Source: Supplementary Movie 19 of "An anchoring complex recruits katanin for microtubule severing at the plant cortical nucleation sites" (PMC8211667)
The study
The authors film fluorescently tagged proteins at the cortex of living interphase Arabidopsis cells, in wild type and in mutants lacking Msd1, Wdr8 or the severing enzyme katanin. They ask how new microtubules, which form on existing ones, are held at or released from the sites where they arise.

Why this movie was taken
It follows katanin at a bundle-forming nucleation site, where a new (daughter) microtubule grows parallel to an existing (mother) one, in a wild-type cotyledon pavement cell. Magenta is GFP-KTN1, the katanin catalytic subunit; green is mCherry-TUB6, which labels microtubules. Single confocal view, one frame every 2 s, clock from -30 s to 286 s; 0 s is nucleation of the daughter microtubule. Scale bar 2 µm. Going by the matching figure, yellow and white arrows mark daughter plus and minus ends, and open and closed arrowheads mark absence and presence of KTN1 particles; the movie's own legend was not available.

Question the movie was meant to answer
Does katanin signal appear where a microtubule forms alongside an existing one, and if so when, relative to what the new microtubule does?

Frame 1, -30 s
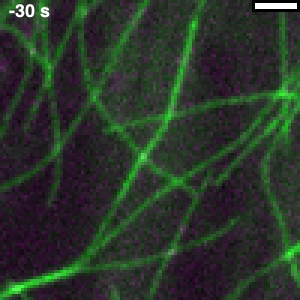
The cortical array of this pavement cell is a sheet of microtubules pressed against the plasma membrane, with no centrosome to organise it. From other work, γ-tubulin complexes dock on the sides of existing microtubules and start daughters, either as branches at about 40° or parallel to the mother, which builds bundles. Msd1–Wdr8 helps anchor the daughter's minus end. Katanin, whose catalytic subunit is KTN1, can cut daughters free at branch sites and also severs microtubules at crossovers. The movie asks whether KTN1 also comes to a parallel nucleation site, where mother and daughter lie too close to separate optically, and whether it arrives before or after the daughter starts growing or its minus end is released.

Thirty seconds before nucleation, mCherry-TUB6 shows an open network of single microtubules and brighter stretches, probably bundles, that cross at many angles. GFP-KTN1 is mostly diffuse, probably a cytosolic pool plus noise. Pale spots where the two labels overlap sit at a few crossovers, including one on the bright, steeply running microtubule, which fits katanin's known preference for such sites. Most of the lattice carries no clear particle, and no cut is visible. The daughter does not yet exist, and one frame cannot show which microtubule will be its mother or which way any of them is growing.

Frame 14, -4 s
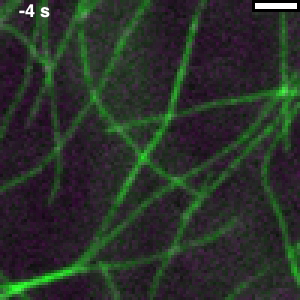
The array is remodelling at its microtubule ends while the nucleation site stays silent. A microtubule coming from the crowded junction ended free at -30 s; its tip, presumably a plus end, has since grown to a steeply running neighbour and may be turning along it. That neighbour is now brighter in mCherry-TUB6 just past the meeting point, as expected if two polymers overlap, but a shallow crossing would look the same this early. If the overlap lasts, it would be a bundle made by encounter, probably stabilised by crosslinkers such as MAP65, and not by parallel nucleation. Another tip has advanced about 1 µm to reach a gently curved microtubule. Near the cell region beyond, a microtubule has lost its stretch next to a bright crossover, through shrinkage or possibly severing, which these frames cannot separate.

GFP-KTN1 spots at crossovers come and go between frames, so the earlier link to katanin's crossover preference is only tentative. Four seconds before nucleation, no lasting KTN1 particle marks a future daughter site.

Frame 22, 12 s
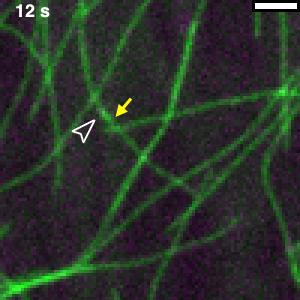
A daughter microtubule has started alongside its mother, with no sign of katanin at its origin yet. Between two crossovers, a short stretch of a previously evenly labelled microtubule has become brighter in mCherry-TUB6, as expected if a second polymer now lies on the first. The authors' plus-end marker creeps roughly 0.4 µm along the mother between 2 and 12 s, about 2 µm/min, though a daughter this short is hard to measure. A γ-tubulin complex on the mother probably templates it and, with Msd1–Wdr8, holds its minus end; neither is labelled here. The authors score KTN1 as absent, and a faint pale tint near the site at 10–12 s is no stronger than flicker elsewhere. Katanin therefore does not seem necessary to start growth.

Nearby, the tip that met its steep neighbour now protrudes beyond it, so it probably crossed instead of bundling. Another microtubule has lost its stretch next to the brightest bundle, leaving a remote stub; severing and depolymerisation remain possible.

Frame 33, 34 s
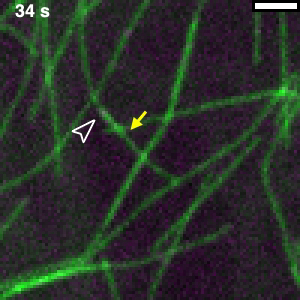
The daughter's plus end keeps elongating along its mother: the plus-end marker advances about 0.95 µm in 22 s, roughly 2.6 µm/min, and the brighter two-polymer stretch of mCherry-TUB6 lengthens with it. Its rear shows no clear departure from the nucleation site, so the minus end is probably still held there. GFP-KTN1 at the daughter's rear rises above its pre-nucleation level from about 20–22 s and stays raised, at roughly 1.6 to 2 times that level. The authors still score it as absent, since no compact particle has formed, but a rise this steady fits low-level recruitment, well after growth began.

Ahead of the daughter, the line it is following, probably the mother itself, loses its stretch beyond the oblique crossover at about 16–20 s, so the mother's far end now seems to lie at that crossing. No KTN1 particle marks the loss, so depolymerisation is at least as likely as a cut. A microtubule that met the mother just beyond the daughter's origin retreats by more than 1 µm, leaving a small spur on the mother's far side, which fits severing at the contact but does not prove it.

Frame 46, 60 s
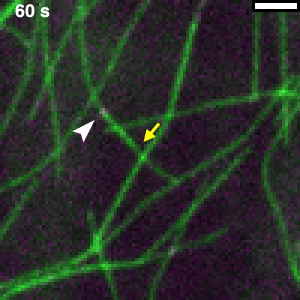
Katanin now concentrates into a compact particle at the daughter's origin, well after growth began. The GFP-KTN1 particle appears at 36–38 s, is strong to about 44 s, then fades through 46–50 s and is almost lost by 52–54 s. The authors score it absent from 52 s, but it is already climbing again by 56–58 s and they score it present at 60 s, though weaker than before. This follows the low-level rise seen earlier and suggests repeated loading or turnover of katanin, though focus and noise could also contribute. From other work, Msd1–Wdr8 at nucleation sites recruits katanin (PMC10095862), which would explain why it comes to a site already anchored. Katanin's presence has not yet meant release: the rear of the brighter two-polymer mCherry-TUB6 stretch stays put, while the plus end gains about 0.9 µm (2 µm/min) and nears the next crossover. Katanin probably must assemble, or act for longer, before freeing the minus end.

Nearby, the microtubule that had retreated from the mother regrows to meet it, so that end is probably a plus end that was rescued. Another tip has grown about 1.6 µm to reach a crossing microtubule.

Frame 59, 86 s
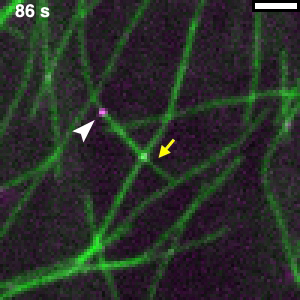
Katanin is now building up at the daughter's origin and holding there while the daughter keeps growing. The GFP-KTN1 particle, weak at 60 s, brightens progressively to about 74 s and stays compact and strong through 86 s, so the earlier brief visit has given way to stable occupancy. KTN1 probably oligomerises into active hexamers here, perhaps with several complexes in one spot, though brightness alone cannot show assembly or activity. Release is still not evident: the particle and the rear of the brighter mCherry-TUB6 stretch have not moved from the nucleation site.

The daughter's plus-end marker advances about 1 µm (2.4 µm/min) and passes the steep microtubule without an evident pause, so the crossing is no barrier. That crossover gains a pale KTN1 overlap late on, too weak to call recruitment yet.

Elsewhere, a growing tip crosses a transverse microtubule and extends about 1.3 µm beyond it, while a neighbouring microtubule loses more than 2 µm, confirming that ends remain dynamic.

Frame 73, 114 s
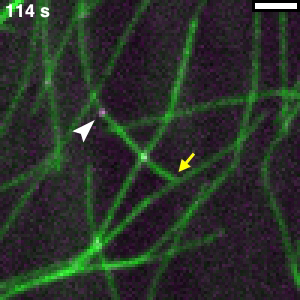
Katanin stays at the daughter's origin through further growth, still without visible release. The GFP-KTN1 particle remains in place throughout, dipping at 100 s, recovering, then paling at 114 s. These dips are within its fluctuation, so they may reflect subunit exchange or focus and do not show departure. The rear of the brighter mCherry-TUB6 stretch also stays put. Resident katanin is therefore compatible with an attached minus end; severing probably needs further assembly or activation.

Meanwhile the daughter's plus-end marker advances about 1.2 µm (2.5 µm/min). The formerly faint mother beyond the steep crossover brightens progressively as the daughter overlaps it, and the daughter now nears the next microtubule. At the steep crossover, which the daughter's plus end passed shortly before, KTN1 climbs from about 102 s to a clear particle by 106–110 s. The new crossing probably attracts it, as crossovers do in other work, although no cut is visible.

Elsewhere, a tip grows about 2 µm across an oblique microtubule. Another free end, rising from the brightest bundle, extends about 1.5 µm in the general direction of the daughter's origin.

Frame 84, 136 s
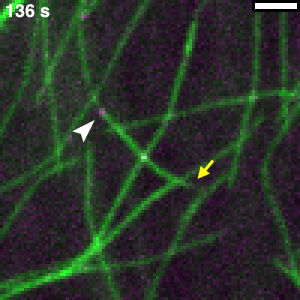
Katanin peaks at the daughter's origin and then declines, still without visible release. The GFP-KTN1 particle is strongest at 118–122 s and stays weaker from 126 s, yet neither it nor the daughter's rear moves, so peak occupancy alone has not freed the minus end. At the steep crossover KTN1 is strongest around 126–128 s, so recruitment there now looks real, though both microtubules remain intact.

The daughter's plus-end marker advances about 0.95 µm (2.6 µm/min), and the daughter crosses the oblique microtubule. Its faint extension enters the space the mother vacated early in growth, so the daughter has probably outgrown its mother. Meanwhile the oblique microtubule loses its stretch just past this contact while a remote piece remains; severing is possible, but no clear KTN1 particle marks it. A brighter tip, probably a second polymer, grows about 1.5 µm along the remaining stretch to the contact.

A second bundle-forming daughter probably starts on the steep microtubule: from about 114–122 s mCherry-TUB6 brightens at one fixed point, and the brighter stretch lengthens away from it by about 0.7 µm. No KTN1 marks this base.

Elsewhere, the curved bundle loses a bright polymer back to its junction within about 10 s, presumably by rapid depolymerisation.

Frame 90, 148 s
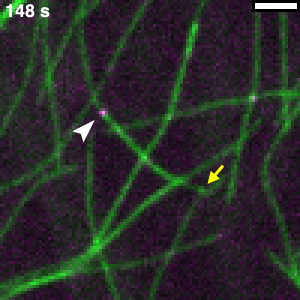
Katanin reloads at the daughter's origin, so the decline I described from 126 s was a lull and not a departure. The GFP-KTN1 particle is still weak at 136–138 s, then brightens progressively and is compact and strong at 144–148 s. Subunits probably exchange at a persistent docking site, though focus may contribute. Neither the particle nor the daughter's rear shifts measurably, so release is still not evident.

The daughter's plus-end marker advances about 0.5 µm (2.6 µm/min), and its faint single-polymer extension now meets another microtubule. Along that neighbour, the brighter mCherry-TUB6 signal disappears over about 1.5 µm within roughly 10 s while a dim polymer stays, as expected if one member of a bundle depolymerises rapidly.

At the steep crossover the KTN1 overlap fades with both microtubules intact, so recruitment there has not led to a visible cut. The gap in the oblique microtubule fills in, probably because the tip that had reached the daughter grew past it; the crossing did not stop it.

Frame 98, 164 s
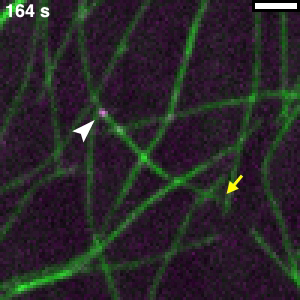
Katanin stays steadily loaded at the daughter's origin, supporting reloading over departure, yet release is still not evident. The compact GFP-KTN1 particle persists through 164 s without measurable movement, as does the daughter's rear. A second KTN1 spot becomes clear by 154 s, about 1.1 µm along the mother–daughter bundle where a transverse microtubule meets it. Because this spot stays put while the origin spot remains, it is probably separate recruitment to the contact and not katanin carried on a freed minus end; no cut is visible there. The free end that rose from the brightest bundle meanwhile reaches the mother right beside the daughter's origin at about 160–164 s.

The daughter's plus-end marker advances about 1 µm (roughly 3.5 µm/min, faster than before), crossing one neighbour and reaching the free-ended microtubule beyond. It may grow faster away from its mother, though its faint tip makes that tentative. Behind it, the stretch next to the oblique crossover fades from two polymers toward one from about 150 s, so one of them, probably the mother, is slowly losing its far end.

The second daughter on the steep microtubule lengthens by about 1 µm from a base still without KTN1. Farther down, that steep microtubule loses its stretch next to the brightest bundle.

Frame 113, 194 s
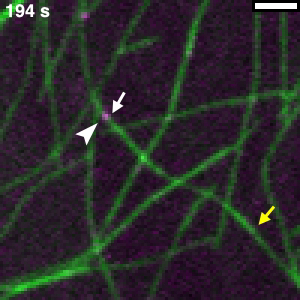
The daughter's minus end now probably begins to leave its origin, more than two minutes after KTN1 first loaded there. The GFP-KTN1 particle holds still until 176 s, just after the authors first mark a minus end, then shifts toward the daughter's plus end, by about 0.1 µm at 178 s and 0.2 µm at 184 s, while nearby crossovers stay fixed. It then advances little and remains visible, so KTN1 probably travels with the freed end. This order fits severing near the base, though the shift is close to the resolution limit. The microtubule that met the mother beside the origin some ten seconds before the shift now overlaps the mother just behind it, so a collision might also contribute. The second KTN1 spot farther along the bundle fades by about 170 s without a visible cut.

The plus end gains about 2.1 µm (4.2 µm/min). An opposing tip closes the gap by 178 s, and their shared path then brightens in mCherry-TUB6, suggesting an antiparallel bundle made by encounter. The marker moves fastest just after they meet, where the two ends are hard to tell apart. Near the oblique crossover, the slow loss of one polymer from the bundle continues.

Elsewhere, a new microtubule sprouts at about 40° from another, probably by branching nucleation, and reaches nearly 2 µm with no clear KTN1 at its base.

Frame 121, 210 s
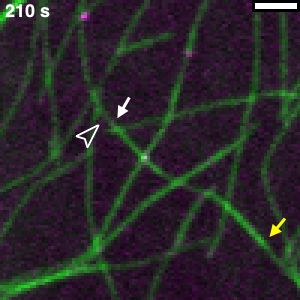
The daughter's minus end now leaves its origin more convincingly, and katanin thins out as it goes. The compact GFP-KTN1 particle persists at 196 s and drops sharply at 198 s, when the authors first score it absent. A faint KTN1 signal stays with the receding end, about 0.5 µm from the origin at 202–206 s, and is lost by 208 s. The brighter mCherry-TUB6 stretch recedes from the site, exposing a dim, intact mother, and the authors' minus-end marker moves about 0.3 µm toward the plus end. This strengthens the case for release, probably by severing near the base followed by slow minus-end depolymerisation, with some KTN1 riding briefly on the freed end.

The plus end advances about 0.8 µm (2.9 µm/min), so the daughter grows in front while shortening behind: hybrid treadmilling.

At the steep crossover, about 2.9 µm from the origin, KTN1 becomes clear from 202 s and strong by 204–208 s, probably by local recruitment, since no particle is seen travelling there.

On the steep microtubule, an older polymer collapses past the base of the second daughter, whose own short stretch remains. KTN1 becomes clear at that base around 204–210 s, some 80–90 s after it started, so here too katanin follows growth. The 40° branch grows another 0.8 µm with its base still attached.

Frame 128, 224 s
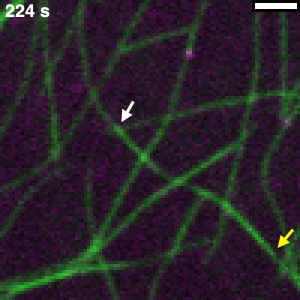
The daughter's minus end, now free of its origin, keeps receding slowly while its plus end grows, so hybrid treadmilling continues without katanin at the start site. GFP-KTN1 does not return there, and the mother remains intact behind the daughter. The authors' minus-end marker shifts about 0.3 µm (1.2 µm/min) and the plus-end marker 0.7 µm (2.9 µm/min), so the daughter gains net length as it moves off. The opposing microtubule's bright overlap lengthens about 0.9 µm toward the daughter's minus end, supporting the antiparallel bundle.

At the steep crossover, KTN1 fades by 214 s. The older polymer on the steep microtubule collapses about 2 µm farther toward this crossover, at roughly 9 µm/min, which fits a shrinking plus end. Just past the crossover, the bundle dims toward one polymer as the slow loss that began at the oblique crossover arrives. Because both losses come from farther away, neither requires a cut at the crossover. KTN1 strengthens at the base of the second daughter, which stays in place.

The 40° branch grows about 0.9 µm to meet a steep microtubule. KTN1 appears briefly at its base around 216–220 s, but the base stays attached.

The microtubule that had grown up to the daughter's origin collapses from about 212–214 s and shrinks past its contact with a neighbour, which then shrinks too. The first was already depolymerising before it passed the contact, so a cut there is unnecessary.

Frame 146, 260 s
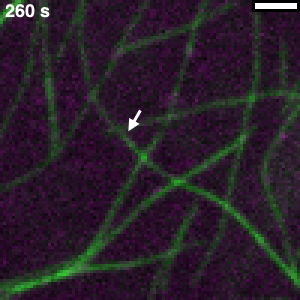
The daughter's freed minus end keeps receding toward its plus end, slightly slower than before: the authors' marker shifts about 0.5 µm in 36 s (0.9 µm/min), and the mother stays dim but intact behind it. Faint GFP-KTN1 recurs near this end at 226–238 s but stays at the contact with the transverse microtubule, so it is probably crossover recruitment. No lasting particle follows the end, so its slow loss of tubulin probably needs no further katanin. The plus end advances about 0.55 µm by 236 s (2.7 µm/min), then merges with brighter polymers; its marker stalls and disappears, so further growth cannot be judged. The opposing microtubule's bright overlap reaches the oblique crossover by about 234 s.

The collapsing polymer on the steep microtubule stops at the steep crossover by about 238 s and regrows slowly from about 246 s, a rescue where KTN1 had clustered some 30 s earlier. In vitro, katanin damage repaired with GTP-tubulin makes such rescue sites (PMC10095862); whether that happens here is a guess.

KTN1 at the second daughter's base peaks near 228 s and weakens while the base stays put. The 40° branch crosses the steep microtubule and grows about 2.3 µm beyond it; pale KTN1 recurs at its base, which stays attached. The microtubule that had retreated from the daughter's origin finishes collapsing into the brightest junction, at roughly 20 µm/min, unlike the daughter's slow minus-end loss.

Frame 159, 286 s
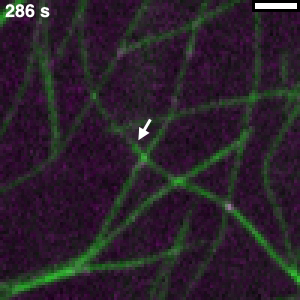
The daughter's freed minus end is still losing tubulin, but unevenly: the authors' marker barely moves until about 274 s, then shifts roughly 0.5 µm by 286 s (about 2.7 µm/min). The bright two-polymer mCherry-TUB6 stretch shortens with it toward the steep crossover, leaving the dim mother behind. A pause followed by faster loss probably reflects changing stability at the minus end. No GFP-KTN1 particle sits on that end, which again argues that katanin acts at release and not during the later shrinkage.

Katanin instead loads farther along the bundle. By 268 s a compact KTN1 particle appears where a steep microtubule crosses it, and stays put to 286 s with no clear cut. At the 40° branch base, KTN1 is clear around 268 s and recurs afterwards, yet the base remains attached. At the second daughter's base KTN1 is now weak, and that base has not moved either. The polymer rescued at the steep crossover keeps regrowing, confirming that its end there is a plus end.

Overall, KTN1 arrived after daughter growth began, stayed with fluctuations for over two minutes, and was lost within about 30 s of the minus end's first shift. That order supports katanin-mediated detachment, though only mutants can test whether it is required.

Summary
Cortical microtubules in this pavement cell build a bundle without a centrosome: a daughter starts on the side of its mother, grows along it, then detaches. The two-polymer mCherry-TUB6 stretch appeared by 12 s with no clear GFP-KTN1 at its origin. The plus end then elongated at about 2–2.7 µm/min, passed the steep crossover by 86 s and, because the mother had lost its far stretch at about 16–20 s, outgrew it by 136 s. KTN1 rose faintly from about 22 s, formed a compact particle by 36–38 s, almost vanished at 52–54 s, returned by 60 s and fluctuated there while the minus end stayed put. Around 176–184 s that end probably began to move, carrying KTN1 about 0.2 µm. The compact particle was gone by 198 s, a faint remnant by 208 s, and the minus end receded at roughly 1 µm/min, leaving the mother intact behind it. With its plus end still growing until it became untrackable after 236 s, the daughter moved by hybrid treadmilling. A second bundle-forming daughter probably began on the steep microtubule at about 114–122 s. γ-Tubulin and Msd1–Wdr8, the probable template and anchor, were unlabelled.

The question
Yes: katanin appears at this parallel nucleation site, after growth begins and before the minus end is released. The authors score KTN1 absent at 0–34 s, although a faint rise is measurable from about 22 s. It is strong at 38–44, 68–122 and 142–176 s. The minus end first shifts at 176–184 s, and KTN1 on it is lost by 208 s. The second daughter shows the same start: growth from about 114–122 s, KTN1 at its base from about 204–210 s, but no release by 286 s. The movie answers presence and order clearly for one complete event, but the exact release time only partly, because the first step is near the resolution limit and another microtubule met the site about ten seconds earlier. It does not show that katanin makes the cut. In other work, katanin needs Msd1–Wdr8 to reach nucleation sites, and without that complex daughters detach even without katanin activity (PMC10095862), so mutants are essential.

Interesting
1. KTN1 loads and fades repeatedly at the origin for over two minutes before release, and sits at the second daughter's base for about 80 s without it. Loading may not be the limiting step; assembly, activation or loss of the Msd1–Wdr8 anchor might be. I am moderately sure of the fluctuation, since focus and noise contribute. Three-colour imaging with Msd1 or γ-tubulin, over many events, would test this.

2. KTN1 visits the steep crossover after the daughter crosses it (peaks at 126–128 and 204–208 s) without a visible cut. About 30 s after the second visit, a collapsing polymer stops exactly there and regrows. Katanin may nick the lattice, and repair with GTP-tubulin may then rescue plus ends, as shown in vitro (PMC10095862). I am fairly sure of the visits and the rescue, but the link is a guess from one case. Comparing rescue at crossovers with and without prior KTN1, and in *katanin* mutants, would test it.

3. The plus end grows at 2.3–2.7 µm/min along its mother, about 3.4 µm/min alone (148–178 s), briefly near 5 µm/min as it meets the opposing microtubule, then 2.8 µm/min in that overlap. Bundling or crosslinkers such as MAP65 might slow growth. My confidence is low: one daughter, a faint tip, and no immediate speed-up on leaving the mother. Comparing bundled with single growth using EB1, in wild type and *map65* mutants, would test it.

